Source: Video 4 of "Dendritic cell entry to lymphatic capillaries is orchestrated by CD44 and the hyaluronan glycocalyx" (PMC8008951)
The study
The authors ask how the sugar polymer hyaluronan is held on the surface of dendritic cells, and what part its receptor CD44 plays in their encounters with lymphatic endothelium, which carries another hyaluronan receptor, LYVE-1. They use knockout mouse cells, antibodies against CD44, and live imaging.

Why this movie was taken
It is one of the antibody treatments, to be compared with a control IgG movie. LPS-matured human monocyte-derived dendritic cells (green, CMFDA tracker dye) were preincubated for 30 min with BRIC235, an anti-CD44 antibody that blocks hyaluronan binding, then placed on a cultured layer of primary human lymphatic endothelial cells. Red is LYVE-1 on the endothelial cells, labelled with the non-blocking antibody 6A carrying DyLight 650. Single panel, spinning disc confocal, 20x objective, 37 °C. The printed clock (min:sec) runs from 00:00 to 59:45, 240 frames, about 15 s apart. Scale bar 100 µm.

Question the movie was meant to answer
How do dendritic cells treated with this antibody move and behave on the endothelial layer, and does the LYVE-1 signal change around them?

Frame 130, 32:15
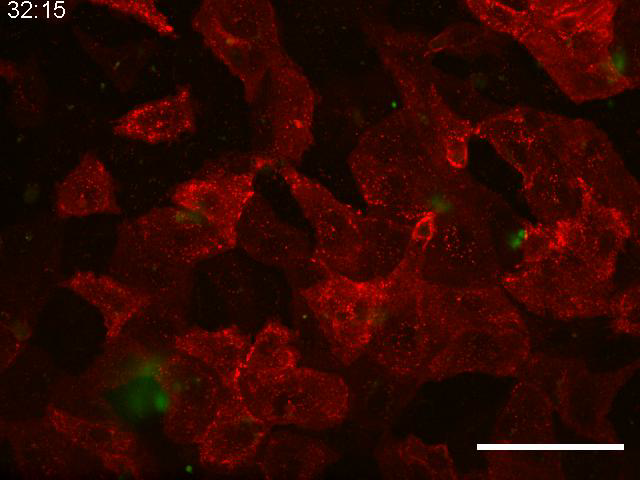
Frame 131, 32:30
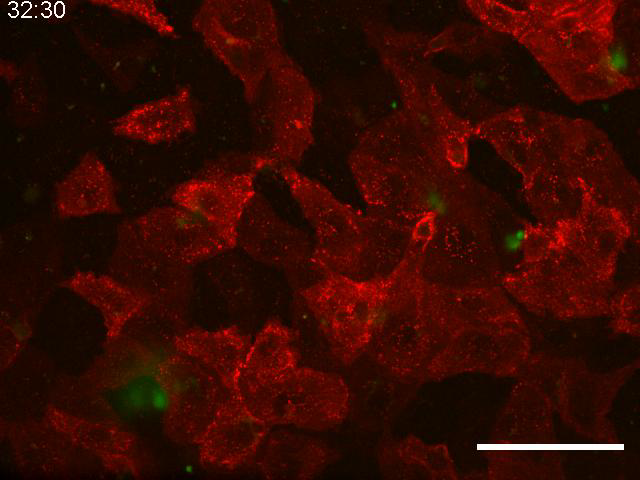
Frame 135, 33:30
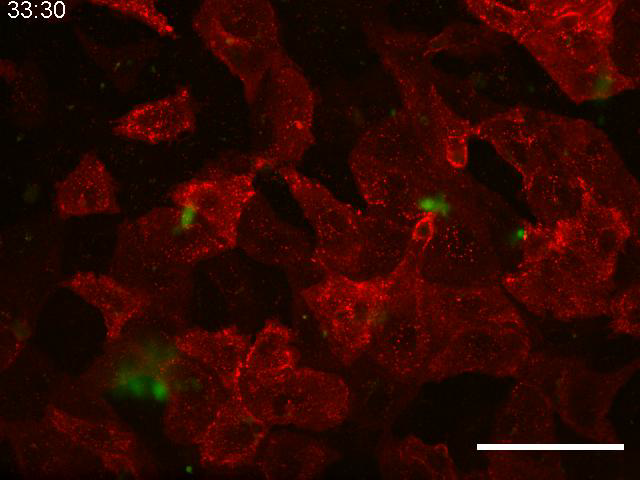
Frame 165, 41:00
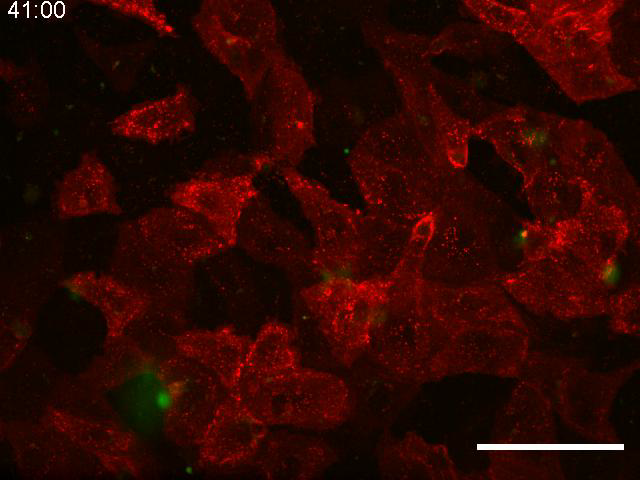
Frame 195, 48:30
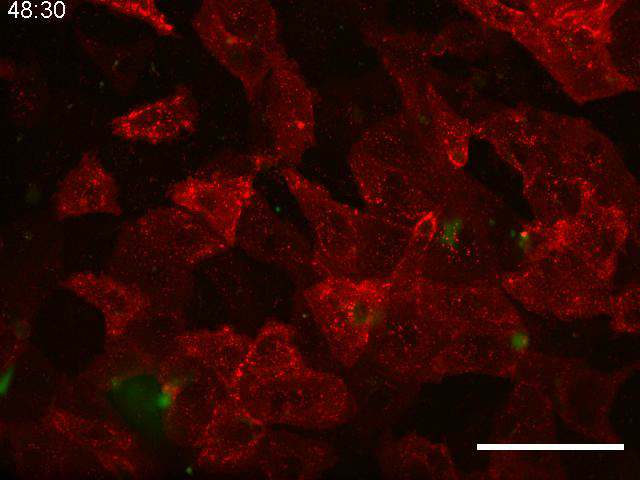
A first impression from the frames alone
LYVE-1 rises only after more than 25 minutes of contact at a fixed foothold. Seen: the cell is at this margin from about 05:00 and pivots round a small spot, but LYVE-1 brightens there only from about 31:30 and then stays high. Established: in the earlier work cited in the notes, LYVE-1 gathered around docked cells within minutes. Inference: the delay could mark the time for hyaluronan to become available again as antibody leaves CD44 or new coat is made, a switch to a CD44-independent anchor, or slow uptake of labelled anti-LYVE-1. The delay separates holding on from visible LYVE-1 accumulation.

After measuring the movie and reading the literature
Late receptor clustering beneath one antibody-treated immune cell
One antibody-treated dendritic cell stayed tethered to the edge of a lymphatic cell for about 26 minutes before the receptor LYVE-1 condensed into a bright spot beneath it; this was seen in one clear case only, and its cause was not tested.

The cause of this delay is untested: the movies contain one clear case, no matched control tether, no hyaluronan probe and no z-stack.

A dendritic cell treated with the hyaluronan-blocking antibody BRIC235 reaches the tip of a LYVE-1-rich endothelial cell at about 05:00 and is held by a small point while its body swings, partly out of focus. Its green does not leave that point up to frame 125. LYVE-1 at the later spot stays at or below its starting level until about frame 123, then more than doubles within a few minutes and remains high. The first reader's observation is right: the delay is about 26 minutes, in one cell.

It is more than ordinary flicker. Of 490 LYVE-1-positive sites without a dendritic cell, none gained as much lasting local contrast and one had as sharp a step. That one counts against a simple reading, since it built a lasting spot at about the same time with no cell near it. Mean red over the patch hardly changes, so the receptor condenses locally without a clear net gain; a weaker, reversible rise came earlier; and the spot lies a few pixels from the first tip.

The most likely account is that the cell settled into ordinary docking late. Around the same time its body compacts and its green falls by about 40 per cent. Yet red begins some minutes before lasting compaction, so compaction did not cause it. In the IgG control, two of three examined contacts gathered LYVE-1 within about 2-4 minutes of coming into focus. The third stayed at an edge for about 30 minutes without a clear gain. It shows that long contact without clustering can occur without BRIC235, but it slid along the edge and never clustered.

Waning block remains possible. The antibody left well over half of the hyaluronan signal, and a second late spot appears by a cell cluster at about 38 minutes. Against it, no wash is described, there is no clear field-wide recovery, and one cell crossing a LYVE-1-rich margin at 40-43 minutes left no lasting spot. Uptake of the labelled anti-LYVE-1 antibody is not excluded.

The paper reports LYVE-1 clustering under control cells and says that BRIC235 disrupts attachment and abolishes cups; Figs 3 and S5 give no latency. A review from the same group gives 'within minutes' as usual. What is left is one late example of a known event, a mild exception to the stated block; whether it is a true cup was not shown.

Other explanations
1. Partial or waning block by BRIC235, hyaluronan becoming available. For: the antibody lowered hyaluronan signal only from about 16,000 to 10,000 (Fig 3A); two late spots appear. Against: no wash of antibody is described, so it may persist; 1 of 1 DC followed across a LYVE-1-rich margin at frames 162-174 left no lasting spot; red-green overlap over the field goes only from about 187 to 217-286 pixels. Untested: needs a hyaluronan probe and labelled BRIC235. About 0.2.
2. CD44-independent anchor during the first 26 min. For: the tether holds without a bright spot. Against: the tip lies on LYVE-1-positive margin from the start, with a weak earlier red rise. Untested. About 0.08.
3. Uptake of the labelled anti-LYVE-1 antibody, by DC or endothelium. For: compact, long-lived red spot overlapping green (late R 189, G 82), patch mean unchanged. Against: the spot stays at the margin. Not excluded; about 0.15.
4. Margin change unrelated to the DC. For: a DC-free spot formed at (300,126) at the same time. Against: 0 of 490 DC-free sites equalled the sustained gain. About 0.07.
About 0.1 is left for causes not considered.

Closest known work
PMC8008951 (opened): nearest. Same movie and the same kind of LYVE-1 clustering at the DC pole; differs in saying the antibody disrupts it, with no delayed event. PMC8393520 (opened at passages): LYVE-1-rich ring structures form within minutes of contact and DCs attach by the uropod; differs in delay and antibody. PMC7152780 (opened at passages): actin limits LYVE-1 movement, and LYVE-1 concentrates beneath hyaluronan-coated beads once actin is disrupted; no timed DC contacts in the passages read. PMC4825007 and PMC11294460: search results only. Johnson 2017 Nat Immunol is cited in these papers but was not read. Left as new: one timed, late clustering event under an antibody-treated cell.

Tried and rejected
Drift, brightness jump at frames 131-134 and green bleed-through as causes. Margin-wide brightening: the wider right margin fell from 101 to 80 and the hub stayed 122-136, although a small box at (538,228) did rise from about 98 to 137 between frames 76-90 and 151-165. Field-wide recovery of LYVE-1 gathering was not clear. The moving DC at the right edge, frames 158-178, looked orange but left no lasting spot. 'Compaction first, clustering second' was dropped, since red started first.

